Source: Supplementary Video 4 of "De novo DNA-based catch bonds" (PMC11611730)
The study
The authors build DNA duplexes as candidate "catch bonds" and test how the bonds respond to mechanical load. There are no cells. Streptavidin-coated polystyrene microparticles (1.36 µm diameter) carrying one DNA strand (CB-CS) are tethered to the floor of a microfluidic channel coated with the partner hairpin strand (CB-HS) mixed with filler DNA. Fluid flow loads the bonds.

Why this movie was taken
It is a close-up of a typical rolling adhesion experiment with the candidate catch bond; a separate movie shows a slip-bond control. Brightfield, ×40 objective, 20 °C. Left panel: shear rate 400 s⁻¹; right panel: 667 s⁻¹. Circles mark tracked particles, green when classed as rolling and red when classed as stopped (velocity threshold 0.5 µm/s). Yellow lines are particle traces; pale or white lines are not explained. According to the methods, out-of-focus particles flowing past are excluded from tracking. Recorded at 60 frames per second; the printed clock runs from 0.00 to 27.71 s, about 0.17 s per movie frame. Scale bar 20 µm.

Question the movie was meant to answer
How do the tethered particles move or stay in place at each shear rate, and does this differ between the two panels?

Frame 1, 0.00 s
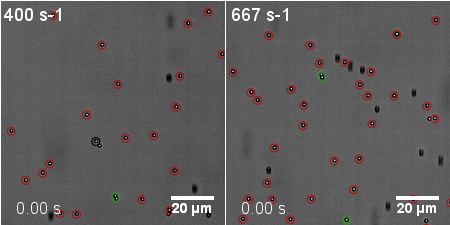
Each particle here is a cell-free stand-in for a cell adhering under flow. Its streptavidin coat carries CB-CS strands that can pair with CB-HS hairpins on the channel floor, while filler DNA spaces the hairpins out. Flow drags and torques the particle, loading the duplexes mostly at its upstream edge. If bonds rupture there while new ones form ahead, the particle rolls; if they outlast the load, it stays put. A slip bond fails faster as force rises, whereas a catch bond lives longer over some force range, as known for selectins and the bacterial adhesin FimH. In this design, force probably opens the hairpin to expose further pairing, though no molecular step is visible here. Drag scales roughly with shear, so the faster flow should load each particle about 1.7-fold more.

At the start, most in-focus particles in both flows are classed as stopped, with only one rolling at 400 s⁻¹ and two at 667 s⁻¹. Their sharp, round images fit surface-held particles, while unbound ones sweep past as blurred streaks along the flow axis. At least one rolling-classed object in each flow looks like a doublet, which would feel extra drag. More particles are held at 667 s⁻¹, but that may reflect loading history, and one frame cannot show bond lifetime.

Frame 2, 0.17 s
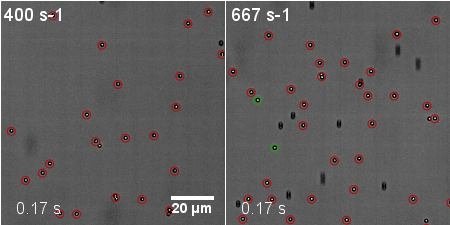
The adhered particles are holding against the flow in both channels: within 0.17 s all but one keep their place, while the blurred unbound particles have been replaced by others. An unbound particle close to the floor should travel tens of micrometres in this time (roughly 45 µm at 400 s⁻¹ and 75 µm at 667 s⁻¹, if its centre moves at about the local flow speed). The held particles are therefore carried by bonds, probably several DNA duplexes sharing the load at each contact.

The exception is one of the two single particles at 667 s⁻¹ now classed as rolling: it has advanced about 0.15 µm, so its rear bonds are probably giving way. The other has not measurably moved yet. Both doublets are now classed as stopped, although neither travelled. A doublet's label could flip because tracking hesitates between its two bodies, which weakens my earlier suggestion that extra drag made the doublets roll. No difference in bond behaviour between the two shear rates can be read yet.

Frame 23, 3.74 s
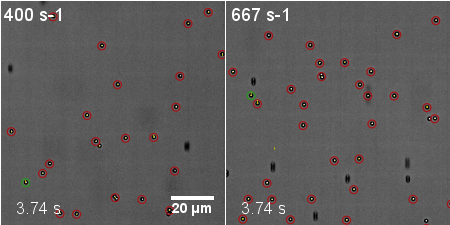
A few particles now creep downstream in short hops, while most stay firmly held in both flows. At 667 s⁻¹, two neighbouring particles have each advanced about 1.5 µm, a third made a hop of about 0.5 µm before largely holding again, and one at the field's edge has begun to creep after 2 s. At 400 s⁻¹, two particles have moved about 1 µm and several others a few tenths. These steps are probably much longer than a DNA tether can stretch, so rear bonds must have broken while new ones formed ahead. That fits rolling, with about a third of a turn for the fastest, although spin itself cannot be seen. Pauses suggest that a few long-lived bonds gate each step.

One rolling-classed particle at 667 s⁻¹ vanished by 0.68 s after advancing about 0.35 µm, leaving only its short trace, so it probably lost its last bonds before others replaced them. One loss is too few to separate the two shear rates.

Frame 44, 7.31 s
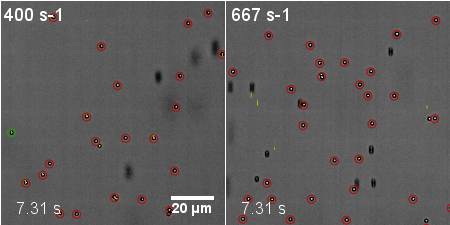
The two flows now separate: the weaker one lets particles creep and keep hold, while the stronger one strips off its rollers and barely moves the rest. At 400 s⁻¹ nine particles advance about 0.3 to 0.7 µm in brief hops at different times, and no tracked particle is lost. Each hop probably marks failure of a few load-bearing duplexes, with rebinding ahead catching the particle.

At 667 s⁻¹ the third hopper, paused and classed as stopped, detaches by 3.91 s. The two neighbours follow by 4.76 and 4.93 s, each after just over 2 µm in all. They had been rolling at 0.4 to 0.5 µm/s, about twice as fast as any creeper in the weaker flow, so the particles that do roll are not slowed by the higher load. One particle at the field's edge still creeps, by nearly 2 µm, while the other 28 hold.

Firmer holding under higher load fits catch bonding. But removal of sparsely bonded particles would also leave a firmly held population, and total bond number per particle is unknown, so the contrast is suggestive only.

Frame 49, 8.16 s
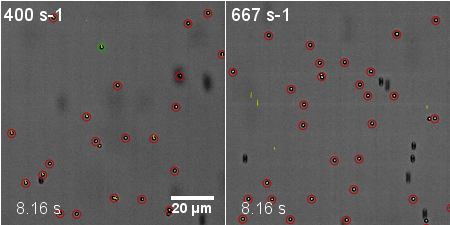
The same contrast continues: particles under the weaker flow still give way in small steps, while those under the stronger flow hold. At 400 s⁻¹ six different particles are briefly classed as rolling, never more than three at once. One of them ends about 0.4 µm farther downstream and two others 0.1 to 0.2 µm, while most of the rest barely move. The steps probably mark rupture of a few load-bearing duplexes, with the remaining or newly formed ones catching the particle. The doublet is turning: its long axis, which lay nearly along the flow at the start, now lies more nearly across it, so its trace spreads sideways. Probably one body has lost tethers while the other still anchors the pair.

At 667 s⁻¹ all 29 tracked particles stay classed as stopped, and the edge creeper has paused. No tracked particle detaches in either flow, so the earlier stripping at 667 s⁻¹ has ceased for now. Catch bonding predicts this firm hold, but so does prior loss of weakly bonded particles, and 0.85 s cannot separate them.

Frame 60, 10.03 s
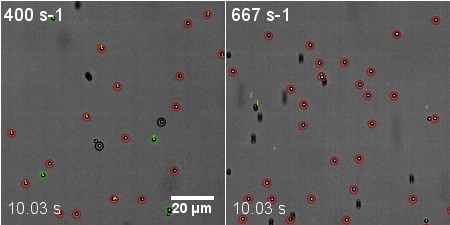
The adhered particles keep the same contrast: at 400 s⁻¹ bonds give way in small, unsynchronised steps, while at 667 s⁻¹ nearly all hold. Under the weaker flow, seven single particles, the doublet and one close pair take turns being classed as rolling, with four at once by 10.03 s. Three end about 0.6 to 0.7 µm downstream, two about 0.3 to 0.4 µm and two about 0.2 to 0.3 µm; the close pair does not travel, so its label probably reflects tracking between two bodies. Stop-and-go motion averaging about 0.3 µm/s in the fastest fits stochastic rupture of a few duplexes, with surviving or new bonds catching the particle.

At 667 s⁻¹ only the edge creeper moves, gaining roughly 0.8 µm between about 8.8 and 10 s, so its earlier pause was temporary, not permanent arrest. No particle detaches in either flow; one member of another close pair at 400 s⁻¹ merely loses its circle as its neighbour gains one. A sharp, newly marked particle there may be a fresh capture or one caught in passing, as a single view cannot confirm binding. The longer hold is consistent with catch bonding but still does not exclude selection of well-bonded particles.

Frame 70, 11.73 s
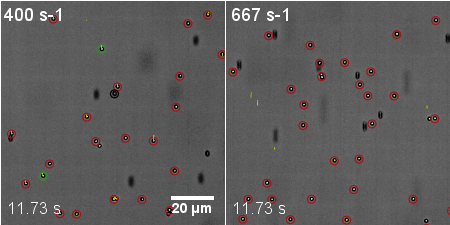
The adhered particles under the weaker flow still slip and re-catch one by one, while 28 of the 29 tracked at 667 s⁻¹ hold. At 400 s⁻¹, one particle near the middle of the field advances about 0.5 µm in several increments spread over the interval and is classed as rolling three times. That stop-and-go motion fits rupture of a few load-bearing duplexes, with surviving or new ones taking the load. Five others gain about 0.15 to 0.3 µm around their own brief rolling labels, so most labels on single particles mark real, if small, slips. A close pair is also labelled but does not travel.

No tracked particle detaches in either flow. The possible fresh capture at 10.03 s was gone by 10.20 s, so it was a passing particle or an encounter too brief to establish lasting adhesion.

At 667 s⁻¹ the edge creeper paused for about a second and then slipped another 0.3 µm near 11.6 s. The doublet there is labelled rolling once without moving. Its neighbours' continued hold remains compatible with both catch bonding and selection of well-bonded particles.

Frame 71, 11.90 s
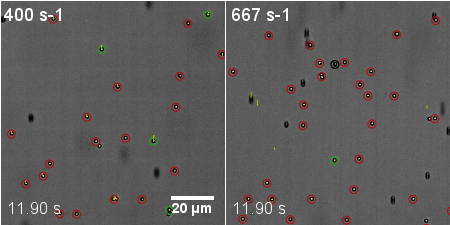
The bonds keep their particles attached in both flows over this 0.17 s, with only tiny slips under the weaker flow. At 400 s⁻¹, the particle just returned to stopped advances about 0.1 µm, the one that stays classed as rolling about 0.05 µm, and one of three newly classed as rolling about 0.07 µm. These shifts lie close to the roughly 0.08 µm that the threshold speed would cover in the interval, so they probably mark individual bonds yielding. The other two new labels come without movement so far, and one of them is on a close pair, where tracking between two bodies could flip the label.

At 667 s⁻¹, one of the 29 held particles is now classed as rolling, but it has not measurably moved. This label alone does not show that its bonds are failing; sustained downstream travel would. Unbound particles are swept past while the tethered ones stay, so flow is still loading the duplexes. The interval adds no new evidence for choosing between catch bonding and selection of well-bonded particles.

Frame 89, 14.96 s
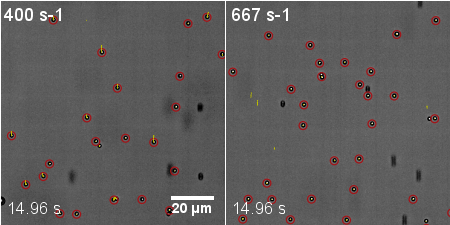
The bonds under the weaker flow let their particles creep again, and all 22 tracked there keep hold. At 400 s⁻¹ one advances about 1.5 µm in several increments, near the 0.5 µm/s threshold on average. Another gains about 1.2 µm, mostly late and with a slight sideways shift, while at least four others advance about 0.5 to 0.7 µm at different times. These steps fit local rupture followed by capture on surviving or new duplexes. All are classed as stopped at 14.96 s, so that label describes a moment, not permanent arrest.

The two farthest movers were classed as rolling at 11.90 s, so those labels probably marked the start of real slips. The single particle so labelled in the middle of the 667 s⁻¹ field returns to stopped without net travel, which fits wobble or noise. There, the edge creeper resumes, gaining nearly 1 µm, while the other 28 hold. Firmer holding at higher shear persists, but selection of well-bonded particles could still explain it.

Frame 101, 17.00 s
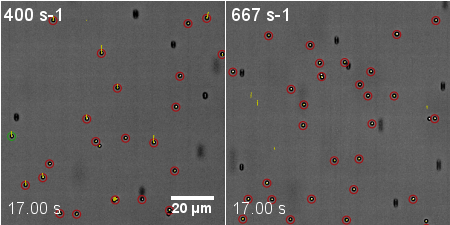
The bonds under the weaker flow keep giving way and re-catching: seven single particles at 400 s⁻¹ are classed as rolling in turn, as are the doublet and a close pair, and all 22 stay attached. The one nearest the upstream end advances about 0.5 µm, with separate rolling labels near 15.3 and 16.7 s, and three others gain roughly 0.4 to 0.6 µm. The doublet turns further, its axis now tilting past the cross-flow direction, while its centre travels little. It probably swings around its remaining tethers as individual bonds break.

At 667 s⁻¹ the edge creeper is classed as rolling at 15.30 and 15.98 s, after more than 5 µm in all, then disappears by 16.15 s. Its body had already slid out of view, leaving only its circle at the border, so detachment cannot be told from loss of tracking. The other 28 hold without resolvable travel. Every particle seen to travel clearly in this flow is now gone, which fits selection of well-bonded survivors as readily as catch bonding. The persistent contrast therefore still cannot establish how force changes a single duplex's lifetime.

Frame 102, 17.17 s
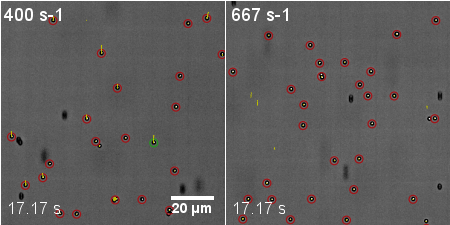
The bonds hold every tracked particle over this 0.17 s, 22 at 400 s⁻¹ and 28 at 667 s⁻¹, and only one takes a resolved step. Under the weaker flow, the particle nearest the side edge slips about 0.2 µm and returns from rolling to stopped, which would fit a slip being caught by surviving or new duplexes.

Another particle there is newly classed as rolling without clear travel. Because its long trace shows it has slipped repeatedly, this may be the start of another step, though a stretching tether or tracking noise could also cross the threshold. The two labels change on well-separated particles, as expected if each contact fails independently.

At 667 s⁻¹ all tracked particles stay classed as stopped while unbound ones are swept past, so their duplexes remain loaded. This brief hold adds nothing to separate catch bonding from selection of well-bonded particles.

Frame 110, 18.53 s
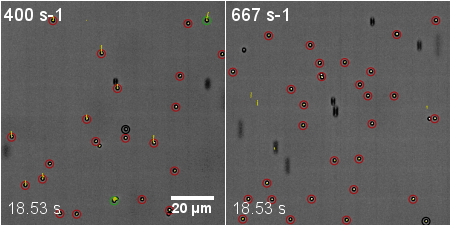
The bonds under the weaker flow keep failing and re-catching locally, and all 22 tracked particles at 400 s⁻¹ stay attached. One near the upstream end advances about 1 µm, almost all of it in a single hop of 0.9 µm between 17.68 and 17.85 s. Such a hop probably means that all its rear bonds let go almost together and new ones caught it ahead. It is the largest step so far, yet the particle was not lost. A second, toward the downstream end, gains about 0.7 µm, mainly at the end of the interval. Their different timing fits independent rupture of a few load-bearing duplexes at each contact.

The doublet is still turning at 18.53 s, its axis now clearly tilted to the other side of the flow, probably still pivoting on its tethers. The particle newly labelled at 17.17 s advances about 0.15 µm by 17.34 s and then stops, so that label marked the start of a real slip. Three others gain about 0.15 µm each.

At 667 s⁻¹ all 28 tracked particles hold with no resolvable motion. This prolongs the contrast, but after the early movers were lost it remains compatible with both catch bonding and selection of well-bonded particles.

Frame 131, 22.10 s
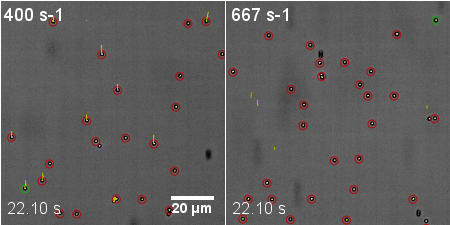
The bonds under the weaker flow nearly all hold from about 18.9 to 19.5 s; then several particles slip, most within about a second after 20.4 s. At 400 s⁻¹ the farthest mover advances about 1.6 µm by 22.10 s, its neighbour gains about 0.9 µm, most of it in one hop near 20.6 s, and then holds, and three others advance about 0.6 to 0.9 µm. The clustering is somewhat tighter than independent slips would usually give, but could still be chance or a brief rise in flow. Other particles stay fixed, which argues against stage drift and suggests that bond number or strength differs between contacts.

The doublet has stopped turning, with its axis now roughly diagonal to the flow. Its coloured circle is replaced at times by a dark ring that jumps between its two bodies, the mark also drawn on close pairs and passing particles without a classified track. The tracker has therefore lost a steady identity, not the particle its hold.

At 667 s⁻¹ all 28 hold; one rolling label at 22.10 s comes without resolvable travel. Selection of well-bonded survivors remains possible.

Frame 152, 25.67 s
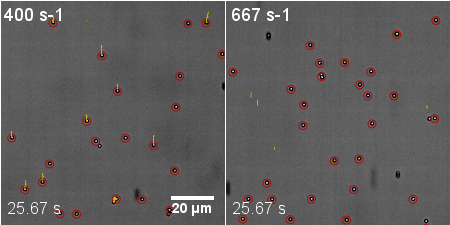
The bonds under the weaker flow still fail and re-catch in small steps: at 400 s⁻¹ at least four particles creep about 0.6 to 0.7 µm and all 22 are tracked at the end. Different particles are classed as rolling at different times, so the slip burst near 20.4 s did not become a lasting rise in flow.

The doublet holds its new orientation. Its marker still alternates between a dark ring and a coloured circle and between its two bodies, so the rolling labels it receives near 24.5 s say little about its bonds.

At 667 s⁻¹, one long-held particle near the upstream end is steady through 25.50 s, but at 25.67 s it has lost its circle and a smeared image sits there. The smear looks like the unbound particles streaking past elsewhere, so one is probably passing over it, although sudden tearing free without prior rolling cannot be excluded from this moment alone. The other 27 hold, and the particle labelled rolling at 22.10 s is stopped again without travel.

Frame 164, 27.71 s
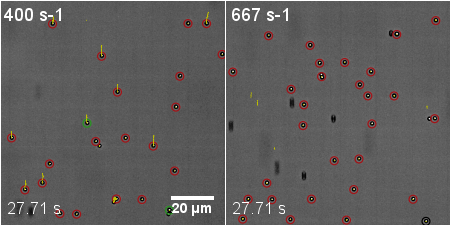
The bonds under the weaker flow are still failing and re-forming at the end of the movie. At 400 s⁻¹ one particle near the middle of the field creeps about 0.9 µm and is still classed as rolling, another gains roughly 0.5 µm, and four more gain about 0.35 to 0.4 µm. All 22 remain attached, which fits rupture of a few duplexes with surviving or new ones taking the load. The doublet keeps its turned orientation.

At 667 s⁻¹ all 28 hold. The long-held particle that was obscured is back, sharp and tracked in place, by 25.84 s, so an unbound particle was passing over it. One rolling label near 26.2 s comes without resolvable travel.

Overall, particles creep and keep hold at 400 s⁻¹, but nearly all stay arrested after early losses at 667 s⁻¹. That is consistent with catch bonding, though selection of well-bonded particles remains possible without the slip-bond control.

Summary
Each particle's CB-CS strands pair with CB-HS hairpins on the floor, probably through several duplexes at once. In a water-like buffer, drag on a held sphere this size should be about 6 pN at 400 s⁻¹ and 10 pN at 667 s⁻¹, with more tension on the upstream bonds because of leverage. When those break and new ones form downstream, the particle advances. Spin and single bonds are not resolved, so rolling is inferred.

At 400 s⁻¹, the same nine of 22 tracked particles crept 3.1 to 5.3 µm over 27.71 s, in brief, mostly unsynchronised hops with pauses; the largest hop was 0.9 µm within 0.17 s. The others did not measurably travel, apart from one doublet that turned, and no held particle was lost. Several slipped together near 20.4 s, but this did not persist.

At 667 s⁻¹, four moving or rolling-classed particles disappeared by 4.93 s, and a creeper at the field's edge was lost from view by 16.15 s. Before that, these movers averaged about 0.2 to 0.7 µm/s, faster than the creepers at 400 s⁻¹. The other 28 held without resolvable travel to the end. Unbound particles kept sweeping past in both flows, so loading continued.

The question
The particles do differ between panels: slow stop-and-go creep with retained adhesion at 400 s⁻¹, against early loss of movers and firm arrest at 667 s⁻¹. Comparing 0.00 with 27.71 s shows this best; the traces lengthen at 11.90 and 18.53 s only in the weaker flow, while short orphaned traces at 8.16 s mark losses in the stronger one.

The movie answers the descriptive question clearly, but the mechanism only partly. In the authors' slip-bond movie, nearly all particles roll at 400 s⁻¹ (about 0.3 to 1.0 µm/s), and most roll at roughly 2 µm/s or more at 667 s⁻¹. Stronger flow does not by itself arrest particles, so the contrast supports catch bonding. Yet five or six particles stay fixed at 667 s⁻¹ even there, and removal of weakly bonded particles could contribute here. There is one field per shear rate and loading history is unknown. A model of rolling cells found that flow can stabilise adhesion even with slip bonds, and that loading history matters (PMC7013535).

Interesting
1. At 400 s⁻¹, creeping and immobile particles coexist, and no immobile single particle is ever classed as rolling. Contacts may differ in bond number, or immobile ones may be stuck nonspecifically. The split is clear, its cause uncertain. Vary strand density, omit CB-CS, or step the same particles from 400 to 667 s⁻¹ and back: catch bonding predicts that creepers arrest and then resume.

2. Creepers average only about 0.11 to 0.19 µm/s, below the 0.5 µm/s threshold, so each is classed as rolling only about a tenth of the time. About 80% of their travel falls in a sixth of the 0.17 s intervals. Pauses may reflect waiting for a few critical duplexes to fail. I am confident of the stop-and-go pattern, less so of that cause. Analyse hop sizes and pause times at 60 frames per second across shear rates and strand densities.

3. The doublet at 400 s⁻¹ turns by roughly 110° during the first 20 s and then stays put, while a doublet at 667 s⁻¹ does not turn. Uneven tethering could let it pivot. The turn is visible in its two bodies, but tracking later jumps between them, so its trace and labels are unreliable. Track both bodies separately in many doublets.

